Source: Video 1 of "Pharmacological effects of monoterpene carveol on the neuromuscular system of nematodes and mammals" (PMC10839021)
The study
The authors test how carveol, a plant monoterpene found in spearmint oil, acts on nematodes (living Caenorhabditis elegans, Ascaris suum muscle and an A. suum acetylcholine receptor) and on rat gut and diaphragm muscle.

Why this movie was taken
It most likely belongs to the C. elegans assay, the only part of the study in which whole worms were filmed. Wild-type N2 adults were placed on nematode growth medium without carveol or with 1 µM to 3 mM carveol, kept at 20°C for 24 or 48 h, and recorded with a camera on an inverted microscope. Worms were also tested by touching with a probe. It is not stated whether this worm is an untreated control or carveol-treated, nor at what dose or time. Single panel, transmitted light, yellow image, no fluorescent marker; part of one worm is in view. No clock or scale bar is visible in the frames supplied; frame interval and magnification are not given.

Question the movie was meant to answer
What are the worm's body movement, posture and, if visible, pharyngeal pumping like under the condition filmed?

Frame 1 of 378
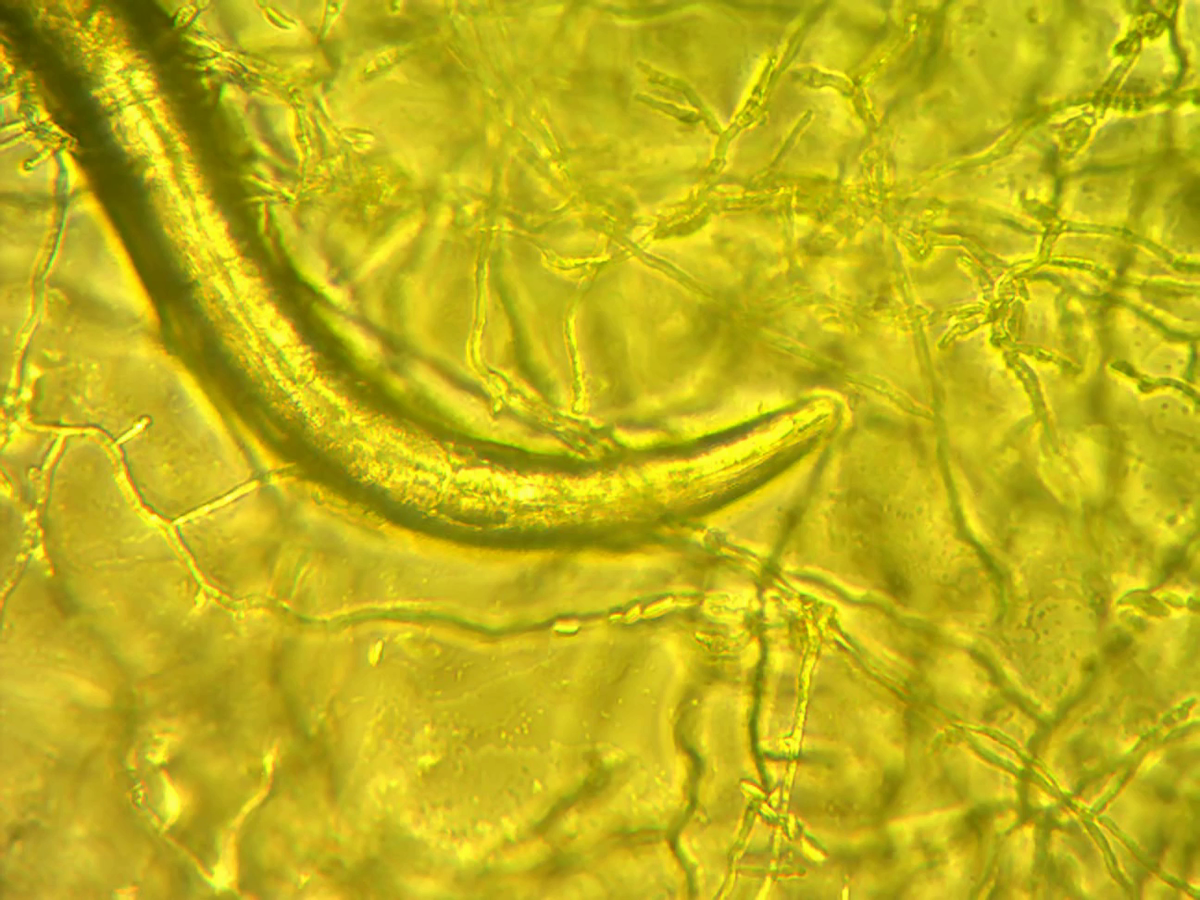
The adult nematode is a pressurised tube: a flexible cuticle surrounds strips of body-wall muscle, the gut and the gonad. In *C. elegans*, cholinergic motor neurons contract muscle on one side while GABA neurons relax the opposite side, and the alternation sends bends along the body. The pharynx, a separate muscular pump, draws in food. Carveol is being tested on this neuromuscular system; weakened cholinergic drive to muscle could reduce bending, although this worm's treatment is unknown.

Here the worm holds one smooth, shallow bend that ends in a tapered but blunt-tipped extremity. The rounded tip favours the head over the fine, pointed tail of an adult hermaphrodite, but I cannot resolve a pharyngeal bulb or grinder to confirm it. The body is full and unkinked, so it shows no obvious collapse, and its granular core with lengthwise lines is probably intestine, whose cells store lipid and other granules. A single posture cannot distinguish a crawling worm from a paused or paralysed one.

Branched filaments, some apparently septate, surround the worm and touch its flanks. They look like fungal hyphae, probably growing as a contaminant, and could obstruct or mechanically stimulate it independently of any carveol effect.

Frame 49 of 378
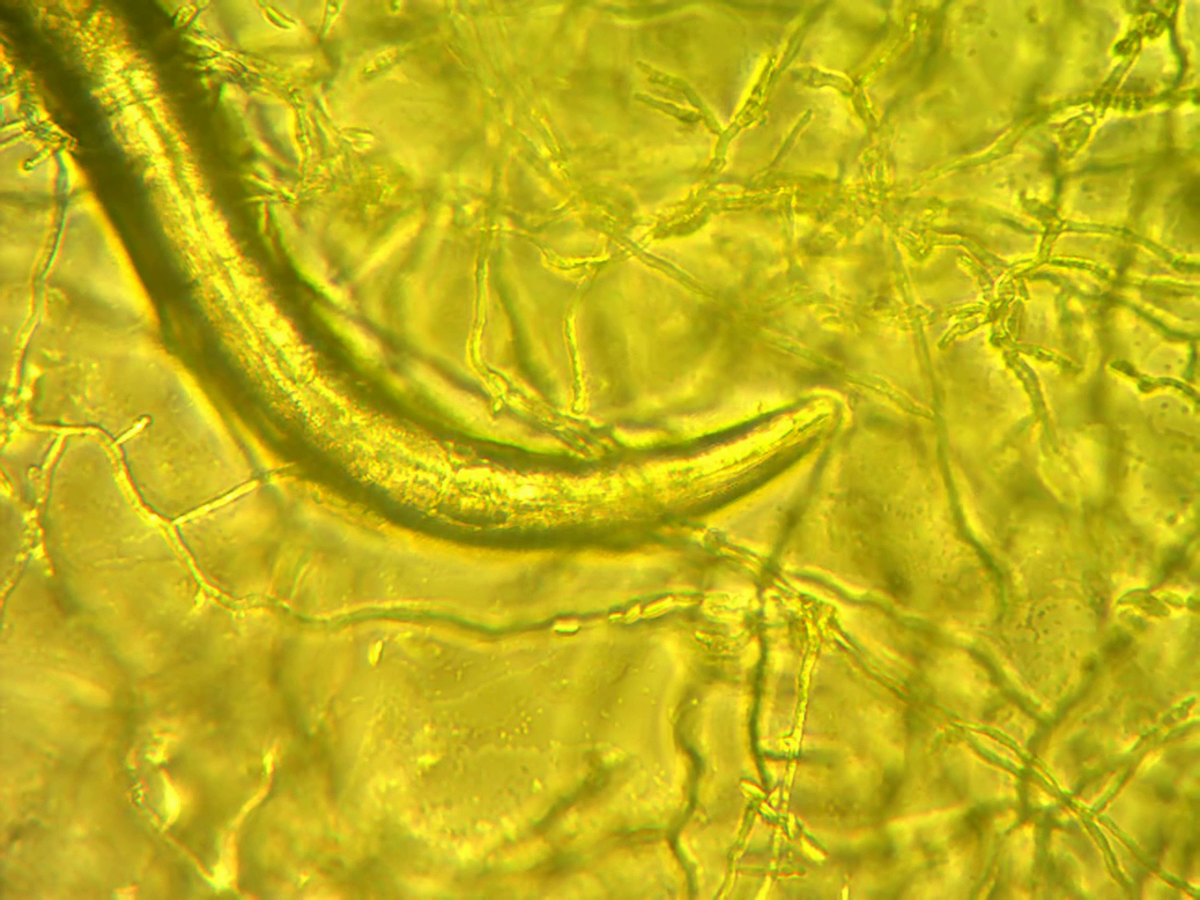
The worm's body-wall muscles produce no visible bend over this interval. The flank, the shallow curve and the blunt tip keep their places against the neighbouring hyphae, and the tip does not swing from side to side. No wave is travelling along the part we can see, so the motor circuit is either not driving alternating contraction here or the muscle is not responding.

If the movie was taken at ordinary video rate, this is only about two seconds. On agar, an actively crawling *C. elegans* would usually shift noticeably in that time, and a foraging head moves faster still, but healthy worms also pause. Stillness therefore fits a spontaneous pause, entanglement in the hyphae, drug-induced paralysis or death. The smooth, full outline shows no progressive shortening or slackening, which says little about muscle tone. Pharyngeal pumping remains unreadable, because no bulb or grinder is resolved. A response to touch would separate a pause from paralysis, but no probe has appeared.

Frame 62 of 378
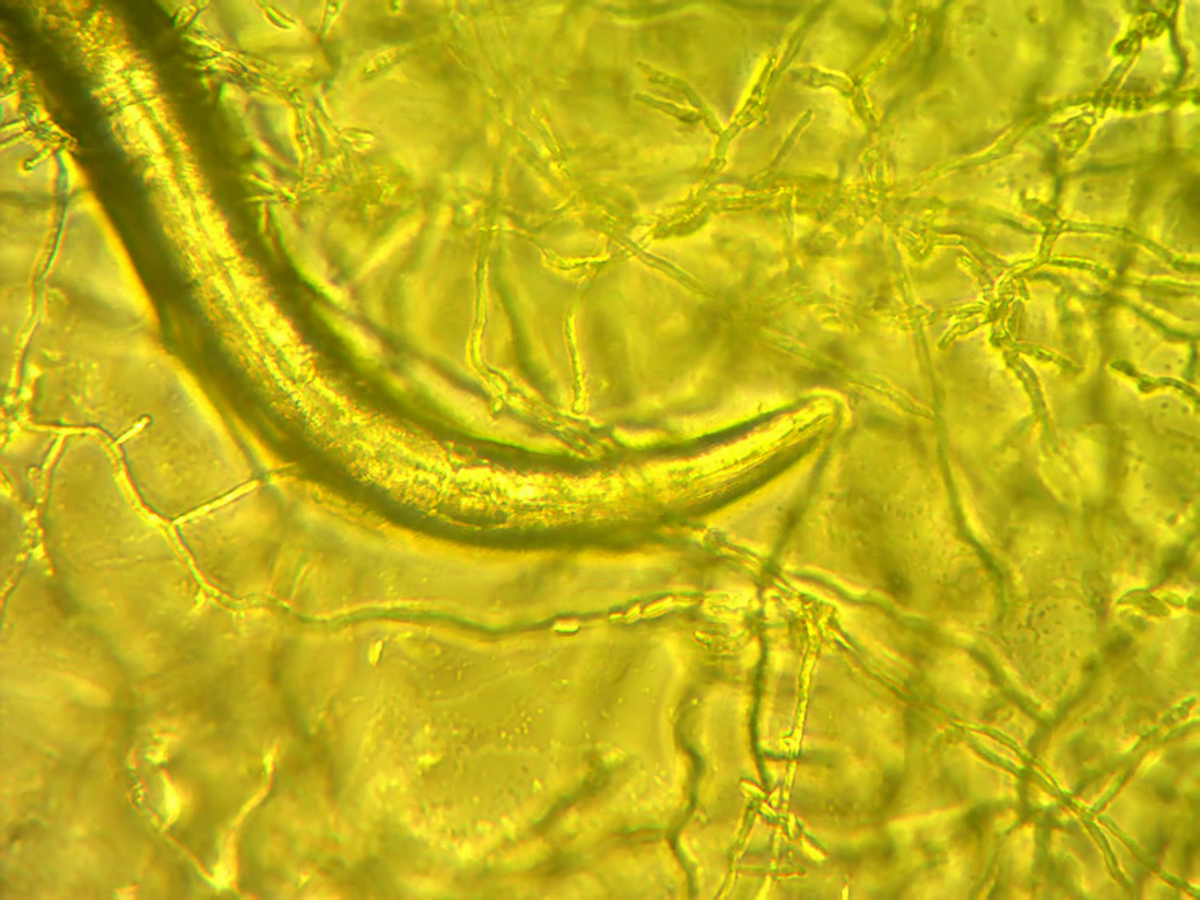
The worm remains motionless, with no sign of alternating body-wall contraction: its bend, flanks and blunt tip keep their places against the hyphae. The hyphae touching the flank are not tugged or bent either, so I see no sign of the worm straining against them, although weak or isometric contraction would not show. The granular core also keeps its pattern, with no visible sloshing of gut contents.

At ordinary video rate this adds only about half a second, too short to rule out a pause. A well-fed *C. elegans* typically pumps its pharynx about three to five times per second on food, so one or two pumps could fit into this interval. None is visible, but without a resolved grinder, or certainty that this is the head, that does not show pumping has stopped. The stillness therefore does not yet separate resting from entanglement, paralysis or death.

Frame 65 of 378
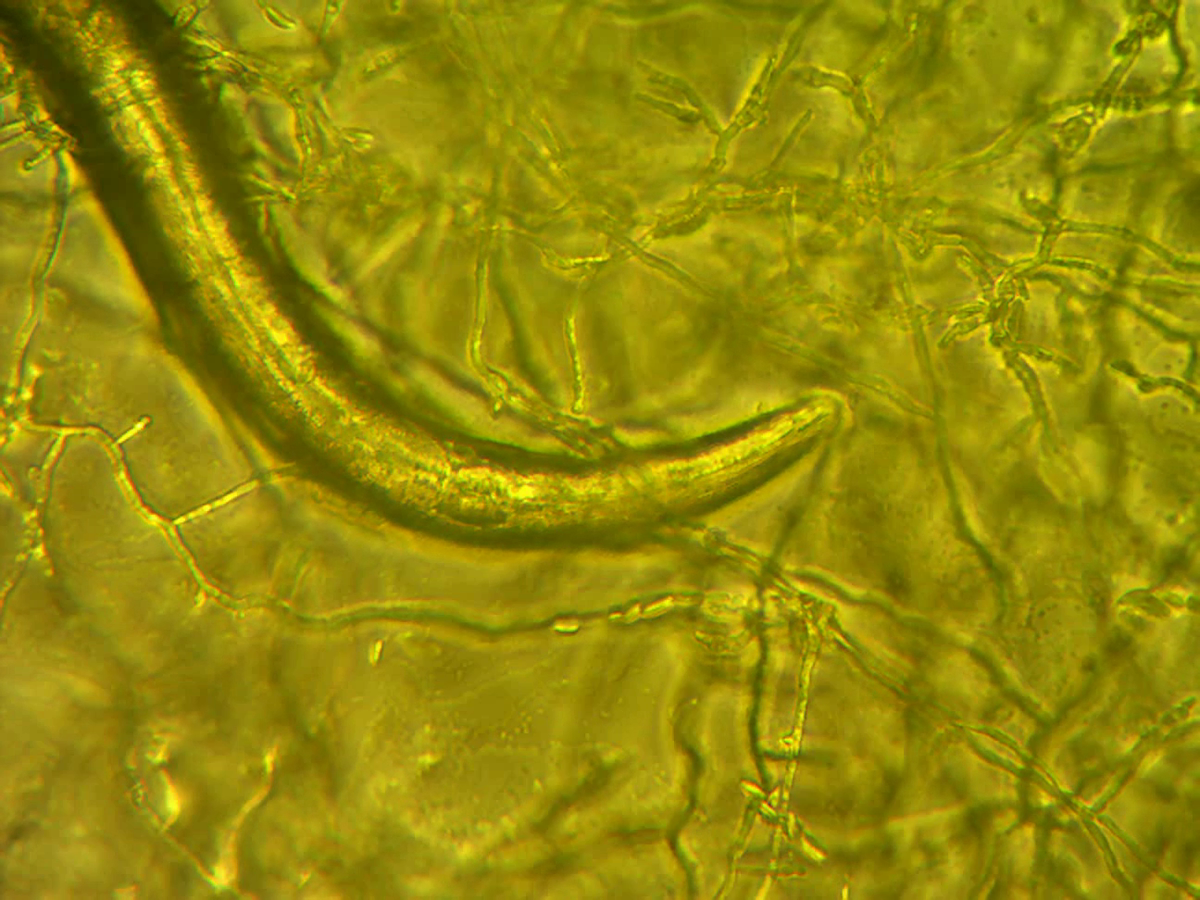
The worm still shows no muscle response: its bend, flanks and blunt tip hold their places against the hyphae, and its granular core keeps its pattern. At ordinary video rate this adds only about a tenth of a second, less than one typical pumping cycle on food, so it barely bears on whether the worm is resting, entangled, paralysed or dead.

The field dims slightly beyond the tip first, then by about a quarter over worm, hyphae and agar alike, so this is a loss of illumination rather than the worm's tissues becoming denser. Shade arriving from one side suggests something moving into the light path, possibly a hand or the touch probe, but no probe is visible and nothing is seen to contact the cuticle. The lack of movement here therefore cannot yet be read as a failed touch response. If a probe does arrive, bending or withdrawal would show that sensory neurons, motor circuit and muscle can still work together.

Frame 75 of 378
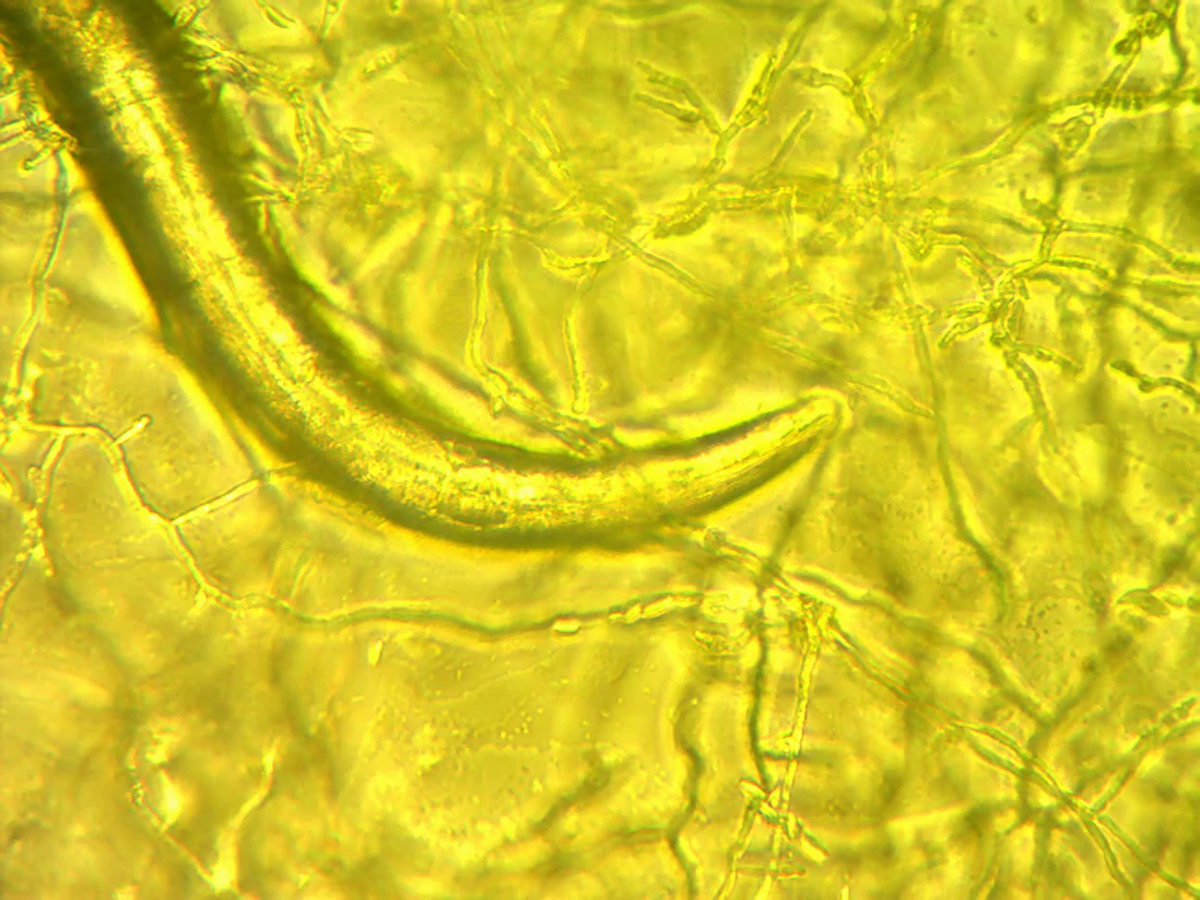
The worm's body-wall muscles still make no visible movement. The bend, flanks and blunt tip keep their places against the hyphae while the light returns and then brightens across worm and agar together. The granular core looks brighter too, but its lengthwise lines and granules keep their arrangement, so the intestine has not visibly cleared or moved its contents.

At ordinary video rate this adds about a third of a second. The dimming passed without a probe coming into view or the cuticle or hyphae being pushed, which weakens my earlier suggestion that a touch test was starting, though something may have crossed the light path. The change in light is also a poor test of responsiveness: *C. elegans* avoids mainly ultraviolet and blue light, through photoreceptors such as LITE-1, and this illumination may contain little of either. Rest, entanglement, paralysis and death all remain possible.

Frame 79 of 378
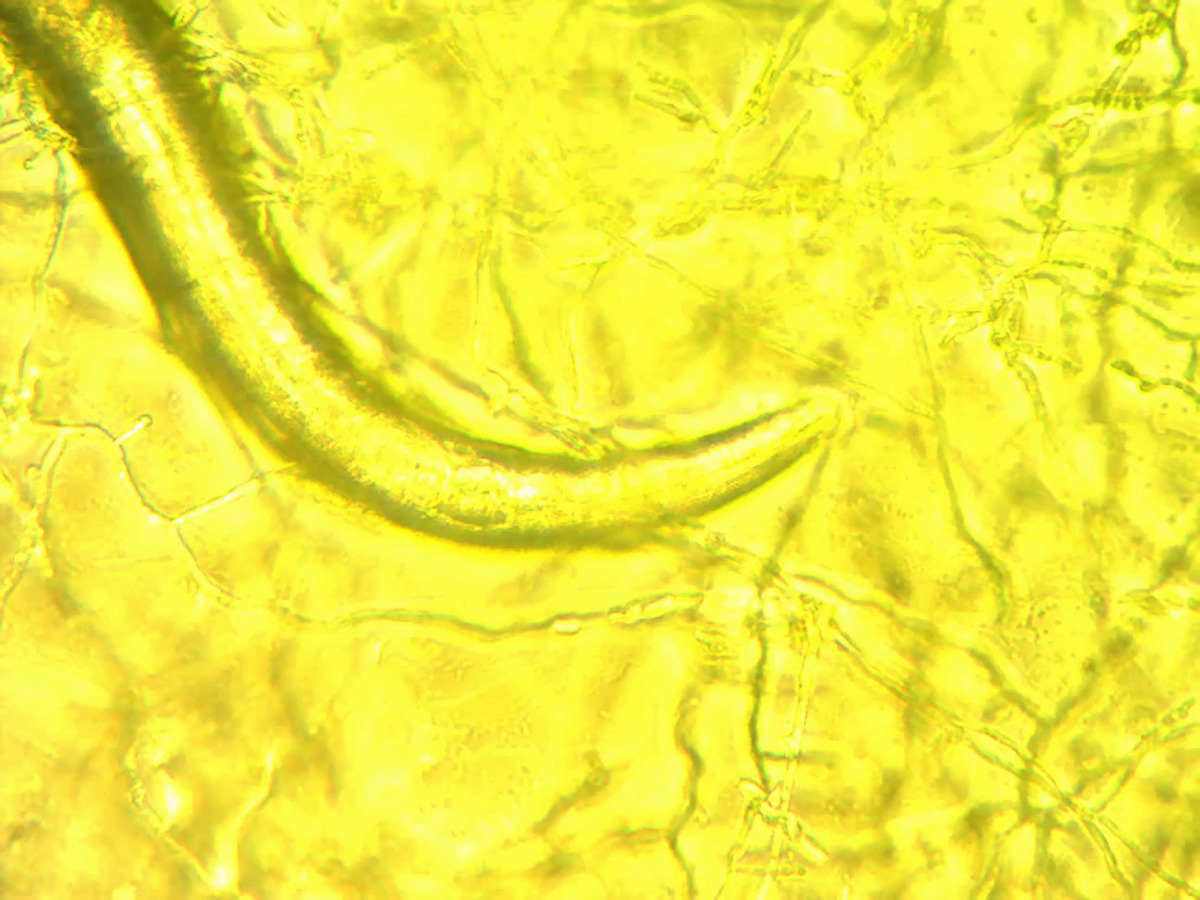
The worm's neuromuscular system still produces no visible movement: the bend, flanks and blunt tip stay in place against hyphae that are themselves undisturbed. At ordinary video rate this adds little more than a tenth of a second, less than a typical pumping cycle on food, so rest, entanglement, paralysis and death remain equally open.

The worm and agar brighten abruptly together in the last frame, so the paler gut region is overexposed rather than cleared of granules; those that remain visible keep their arrangement. An even brightening just after the shade has lifted looks like a camera that raised its exposure for the dark and has not yet lowered it. That leaves an object crossing the light path as a likely cause of the shade, and means the worm itself may have received no extra light. Absence of movement here is therefore not evidence of lost sensation or muscle function.

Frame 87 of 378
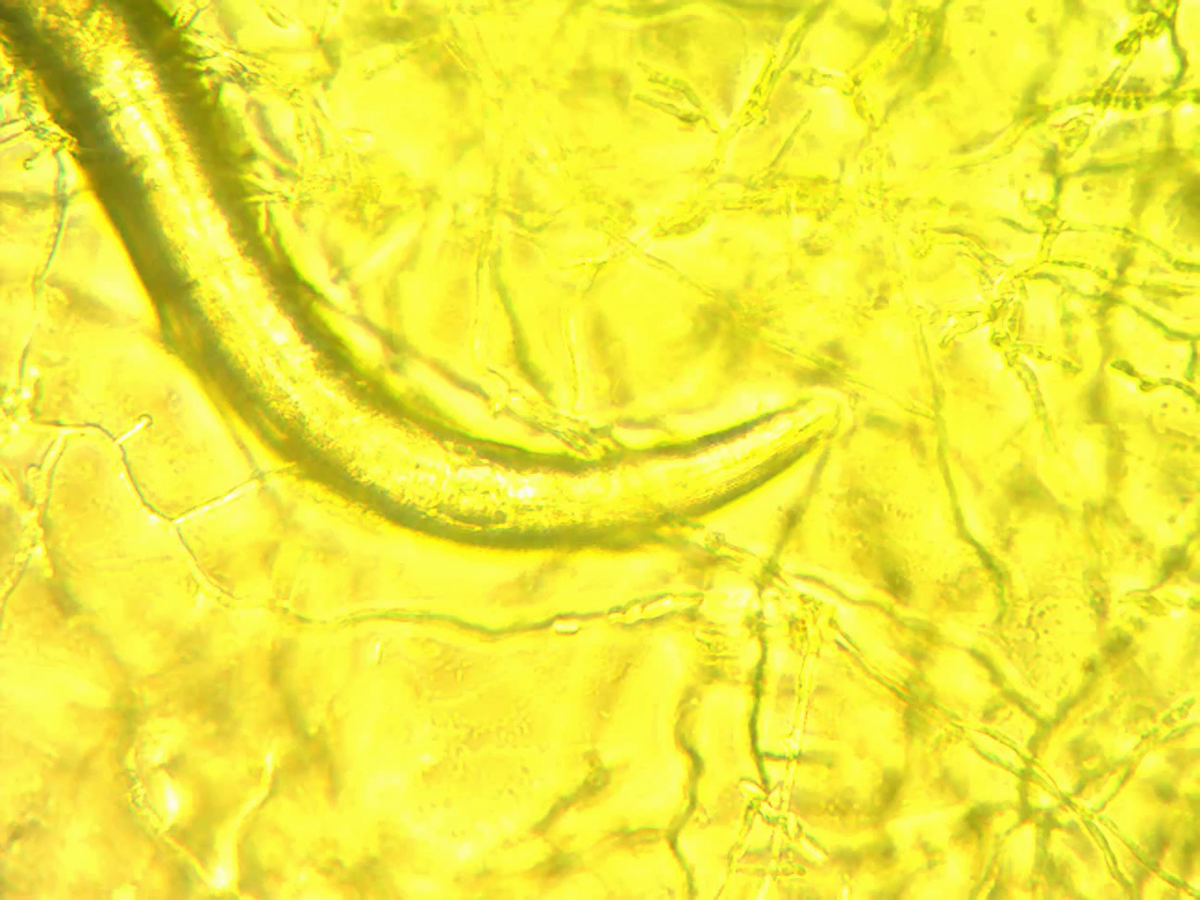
The worm still generates no visible body bend or tip swing. The bend, flanks and blunt tip hold their places, and the hypha that meets the outer flank stays straight and undisplaced, so the body-wall muscle is not visibly pulling on or pushing against it. The gut granules also keep their arrangement, with no sign of contents being moved along.

At ordinary video rate this adds roughly a quarter of a second, for about three seconds of stillness in all. The worm has now stayed still slightly longer after the brightening, but *C. elegans* often takes seconds to avoid even effective blue or ultraviolet light, so this still does not show lost sensation. Three seconds without movement makes active crawling or foraging unlikely during this stretch, but a pause, entanglement, paralysis and death remain unresolved. No probe has touched the worm, and pharyngeal pumping remains unreadable.

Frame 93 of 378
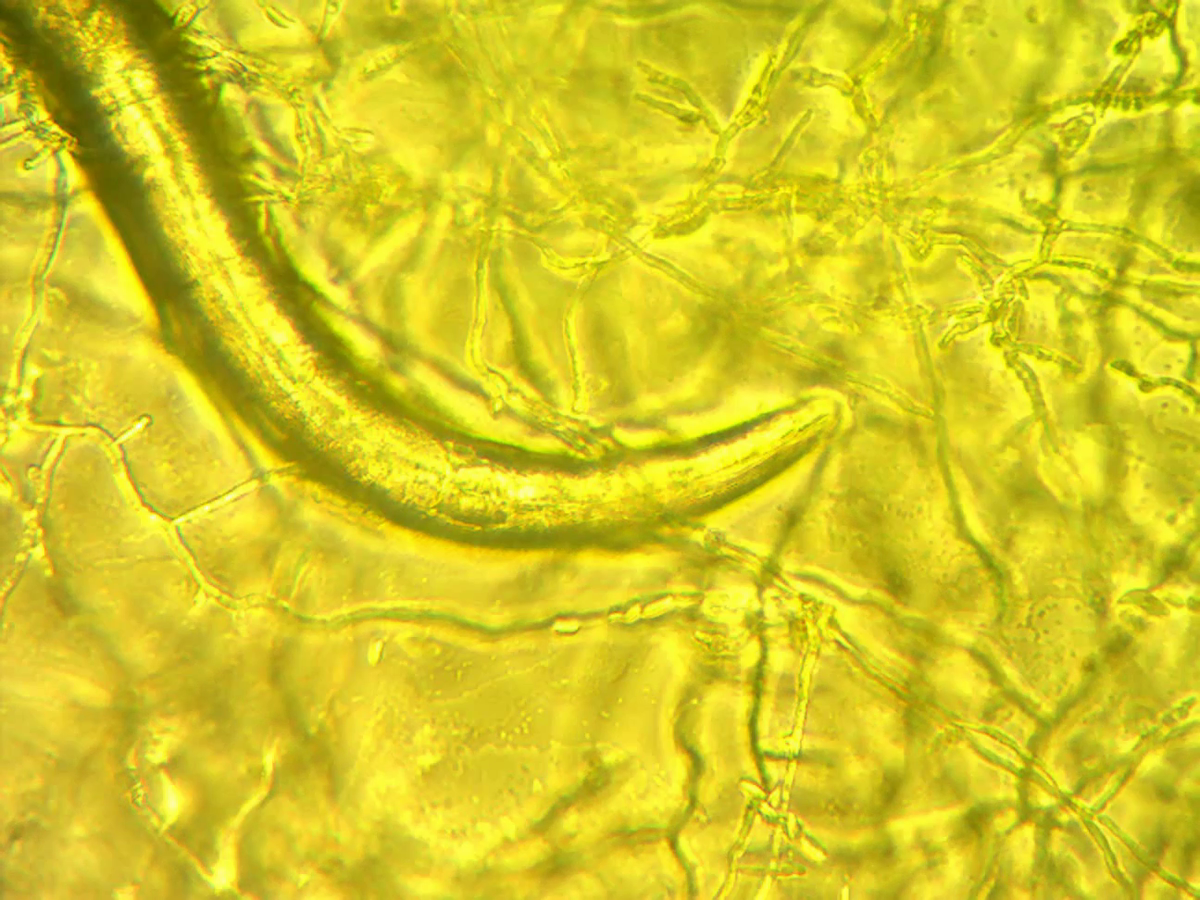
The worm still shows no muscle activity: its bend, flanks and blunt tip hold their places, and the hyphae against the cuticle are not pulled or pushed. At ordinary video rate this adds about a quarter of a second, so rest, entanglement, paralysis and death all remain possible.

As the glare drops across worm and agar alike, the gut granules reappear in their earlier arrangement, confirming that the intestine had not cleared. The granular tissue reaches close to the tapering end, and I still see no muscular bulb there. In *C. elegans* the pharynx fills roughly the first two body widths behind the mouth and ends in a rounded bulb, so my earlier preference for the head now looks weaker, and this may be the tail. If so, pumping could not be judged here at all.

Small particles on the agar, possibly bacteria or fungal spores, also stay put, with no visible sign of the worm stirring them.

